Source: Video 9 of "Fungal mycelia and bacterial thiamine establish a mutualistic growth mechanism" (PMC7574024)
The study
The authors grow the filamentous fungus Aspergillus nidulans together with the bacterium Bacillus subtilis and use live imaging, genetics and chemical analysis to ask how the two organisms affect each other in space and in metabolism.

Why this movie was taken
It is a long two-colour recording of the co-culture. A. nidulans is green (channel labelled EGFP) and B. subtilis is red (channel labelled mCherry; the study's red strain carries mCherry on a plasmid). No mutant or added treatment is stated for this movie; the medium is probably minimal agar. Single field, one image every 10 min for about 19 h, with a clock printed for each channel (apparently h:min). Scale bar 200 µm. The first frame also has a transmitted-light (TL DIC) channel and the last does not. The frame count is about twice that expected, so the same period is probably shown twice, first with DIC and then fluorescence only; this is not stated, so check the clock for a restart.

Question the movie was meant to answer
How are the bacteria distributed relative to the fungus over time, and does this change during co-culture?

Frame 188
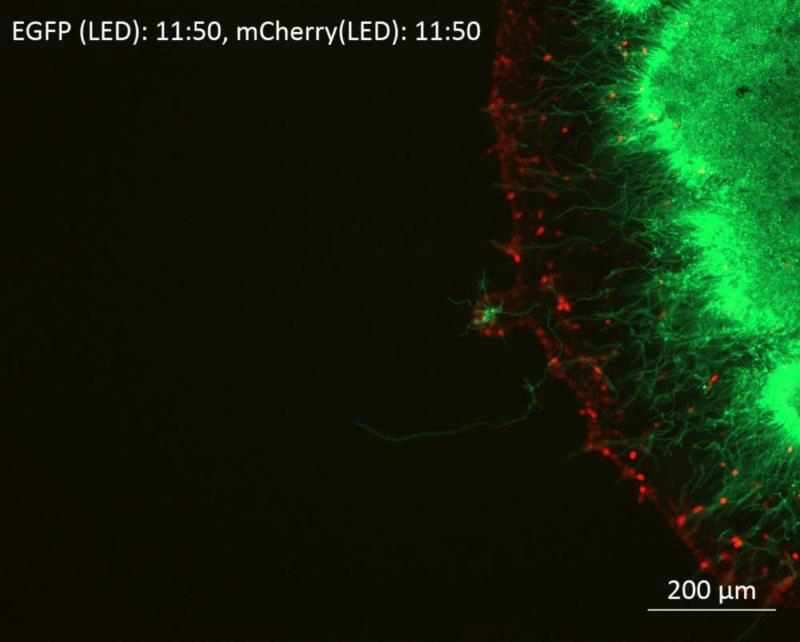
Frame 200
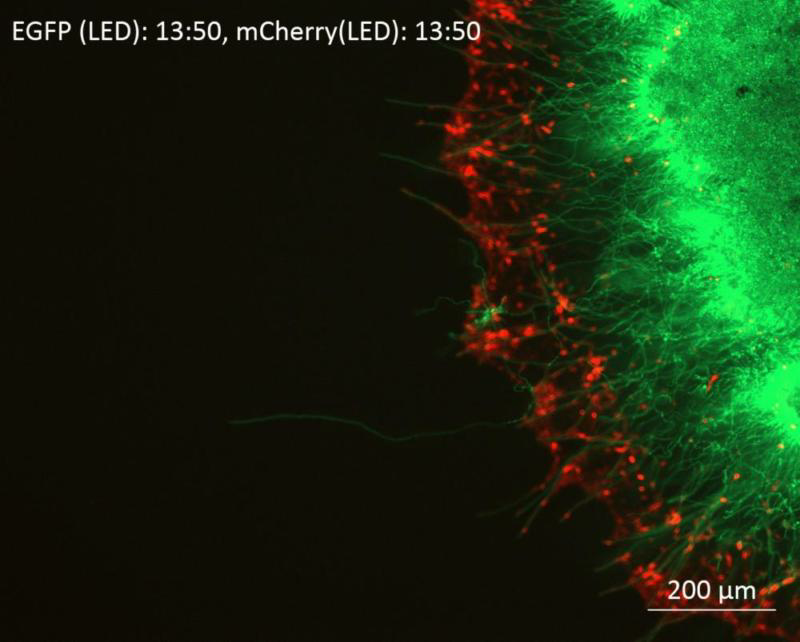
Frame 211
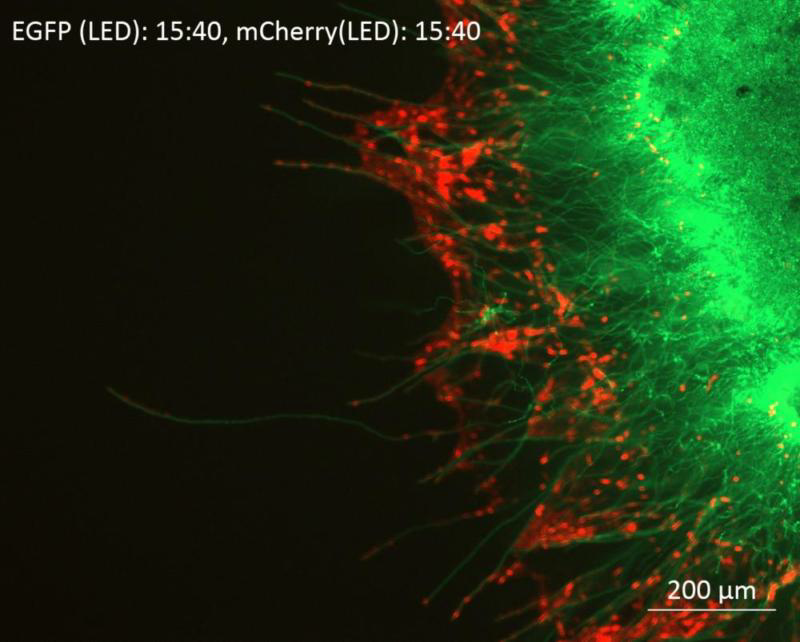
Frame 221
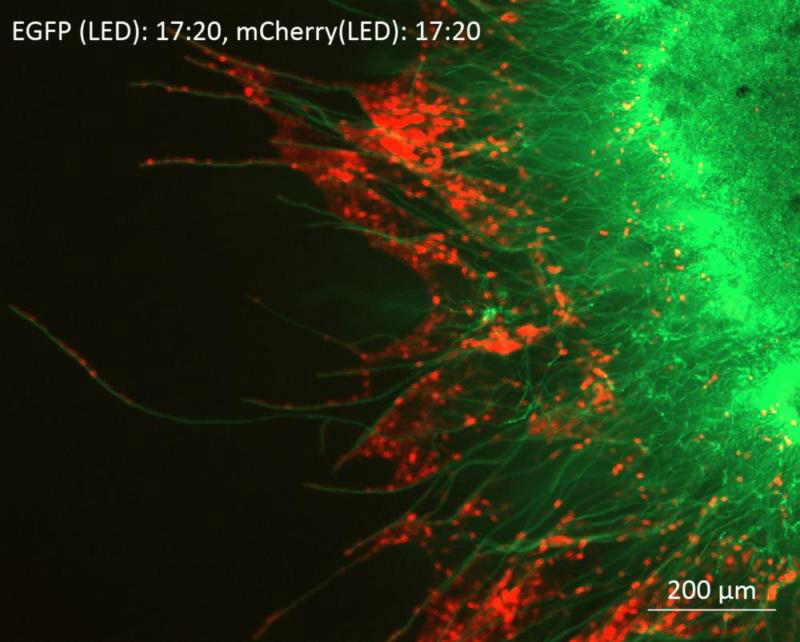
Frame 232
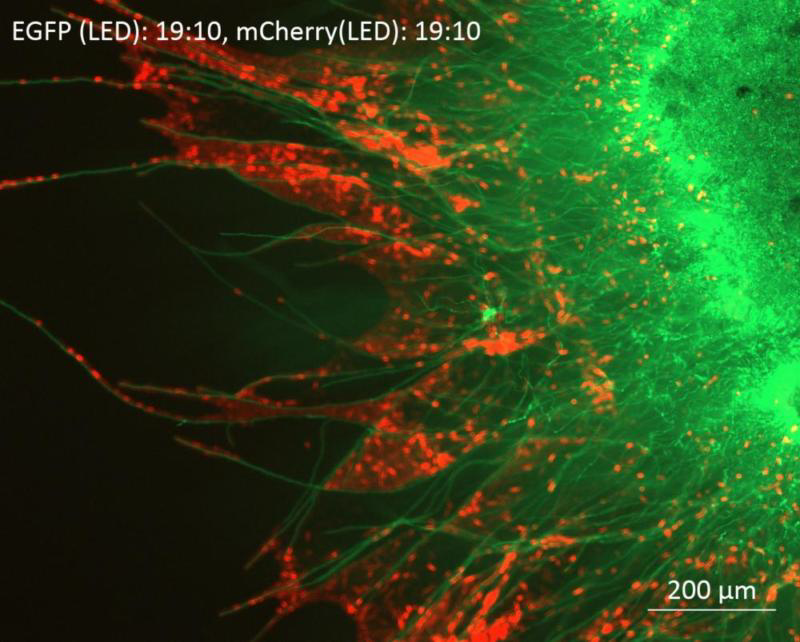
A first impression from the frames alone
Bacterial strips move outward as units and leave nearly clear agar behind. Frames: a strip spanning hyphae appears by 14:40 and lies about 60-70 µm further out by 15:40, with the area behind it nearly empty. A second strip does the same near the upper bundle late in the movie. Inference: growth by division should leave descendants behind, so an emptied wake suggests a liquid bridge that slides with the extending hyphae and carries its swimmers. The hyphae would then be transporting a parcel of water as well as serving as a track.

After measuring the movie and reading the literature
Bacterial bands slide outward between fungal threads
In one movie, two bands of bacteria stretched between fungal threads moved outward more slowly than the growing tips, one of them leaving a nearly clear gap for about an hour, and two packed pockets emptied into a neighbouring gap within ten minutes; a moving water film may explain this but was not imaged.

The tests that would show a water parcel (dye, beads, a non-flagellated strain between hyphae, faster frames) cannot be run on this movie, and no other movie viewed repeats the effect (0 of 4). What follows is one field.

Bacillus subtilis with Aspergillus nidulans is usually pictured as swimming along hyphae. Here many bacteria occupy webs between hyphae, and the first reader saw strips move outward and leave clear agar behind.

Both named bands do move outward at both edges (2 of 2). At about 14:40 a thin arc separates from a denser pocket; in 50 min its front and rear advance 48 and 47 µm, about 57 µm/h, with red just behind at 9-22% of the peak. The upper band moves at about 68 µm/h, but its wake is only partly clear, so a nearly clear wake holds in 1 of 2. Two nearby tips grow at 98 and 111 µm/h.

'As units' is too strong. The lower band's signal doubles and then falls, it widens after frame 211 and then briefly outruns the tips measured, and its wake refills within about an hour.

Two further events were found. Between frames 212 and 213 a packed pocket loses 184 units and the next gap gains 182, or 183 and 155 with another correction. Between 222 and 223 another pocket loses 43 and the gap across a hypha gains 47. Boxes were drawn after the events were seen, drops of this size are rare but not unique among random boxes, and many smaller drops occur in the late rim. Matched gain next door still argues against fading or focus loss.

The favoured cause, a moving edge of water film confining swimmers, is inferred. Swimmers at about 30 µm/s should quickly fill a clear zone if it held swimmable liquid. But DIC shows no clear meniscus, and swimmers gathering at an advancing film edge could look much the same at 10 min per frame. Towing of water by hyphae is less likely still. In Video 10 bridges keep their rear edges and holes fill; in Video 8 flagella-mutant clusters smear without sliding.

The source paper shows this movie as two stills (Fig 2D) and suggests water around hyphae, but bands and transfers were not found in what was read. A 2026 study with dyed liquid reports bacteria confined to, gathered at the edges of, and moved by liquid patches. This is a new case of a known kind.

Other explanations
1. Active swimming with accumulation at an advancing film edge, water behind remaining: about 30%. For: strain 168 swims along hyphae at about 30 µm/s; bacteria collect at liquid perimeters in another system; band signal changes as if cells come and go. Against: free swimmers should refill the wake quickly, and one-interval emptying needs a connection to open suddenly. At 10 min per frame this cannot be excluded.
2. Growth at the front with loss behind: under 5%. Against: the rear moves at the speed of the front, and about half of a dense pocket box moves next door in 10 min.
3. Fading, focus loss, drift or splice: about 5%. Against: matched local gain, unchanged neighbouring structures, smooth frame differences.
4. Flagella-independent passive flow: untested. The paper gives Δhag 'flow' to the tip at 0.018 µm/s (65 µm/h), similar to the 56-69 µm/h here. Against: in V8 Δhag clusters smear and deform but do not slide as bands; in sampled V5 frames the main cluster barely moves.

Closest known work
Nearest, opened and read in part: PMC13637486 (Moratto 2026), Pseudomonas putida with the oomycete Pythium ultimum in a microchannel. Same: bacteria only inside liquid films (26/26), concentrated at film perimeters, trapped in pools by hyphal structures (8/26), moving between pools (20/26), pulsing films moving bacteria (5/26). Left as new, in the parts read: on open agar, front and rear of a band tracked against tip speed (2 bands), and roughly signal-matched transfers between neighbouring gaps (2 events).
PMC9476585 (abstract only): film thickness sets whether hydraulic flow carries bacteria; abiotic devices.
PMC5780524 (abstract only): bacteria swim in liquid layers on hyphae.
PMC4616241 (abstract only): surface tension restrains B. subtilis colonies until breached; no fungus.
PMC7574024: the source, read in passages.

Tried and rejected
First band detector jumped between features in the upper region; replaced by row profiles, but its high wake values for the upper bundle are kept as evidence against a clear wake. First box for the 222-223 pocket was misplaced and showed no change; corrected in a check. Abrupt-drop scan gave many hits in the crowded late rim; the two events were chosen for spatial coherence, by eye. Green-to-red correction of 0.35 replaced by the measured 0.06. 'Sealed parcel' rejected for the lower band. V10 checked as a repeat and rejected. Not run: paired loss/gain null, frame-by-frame check of V6 and viewing of V4.

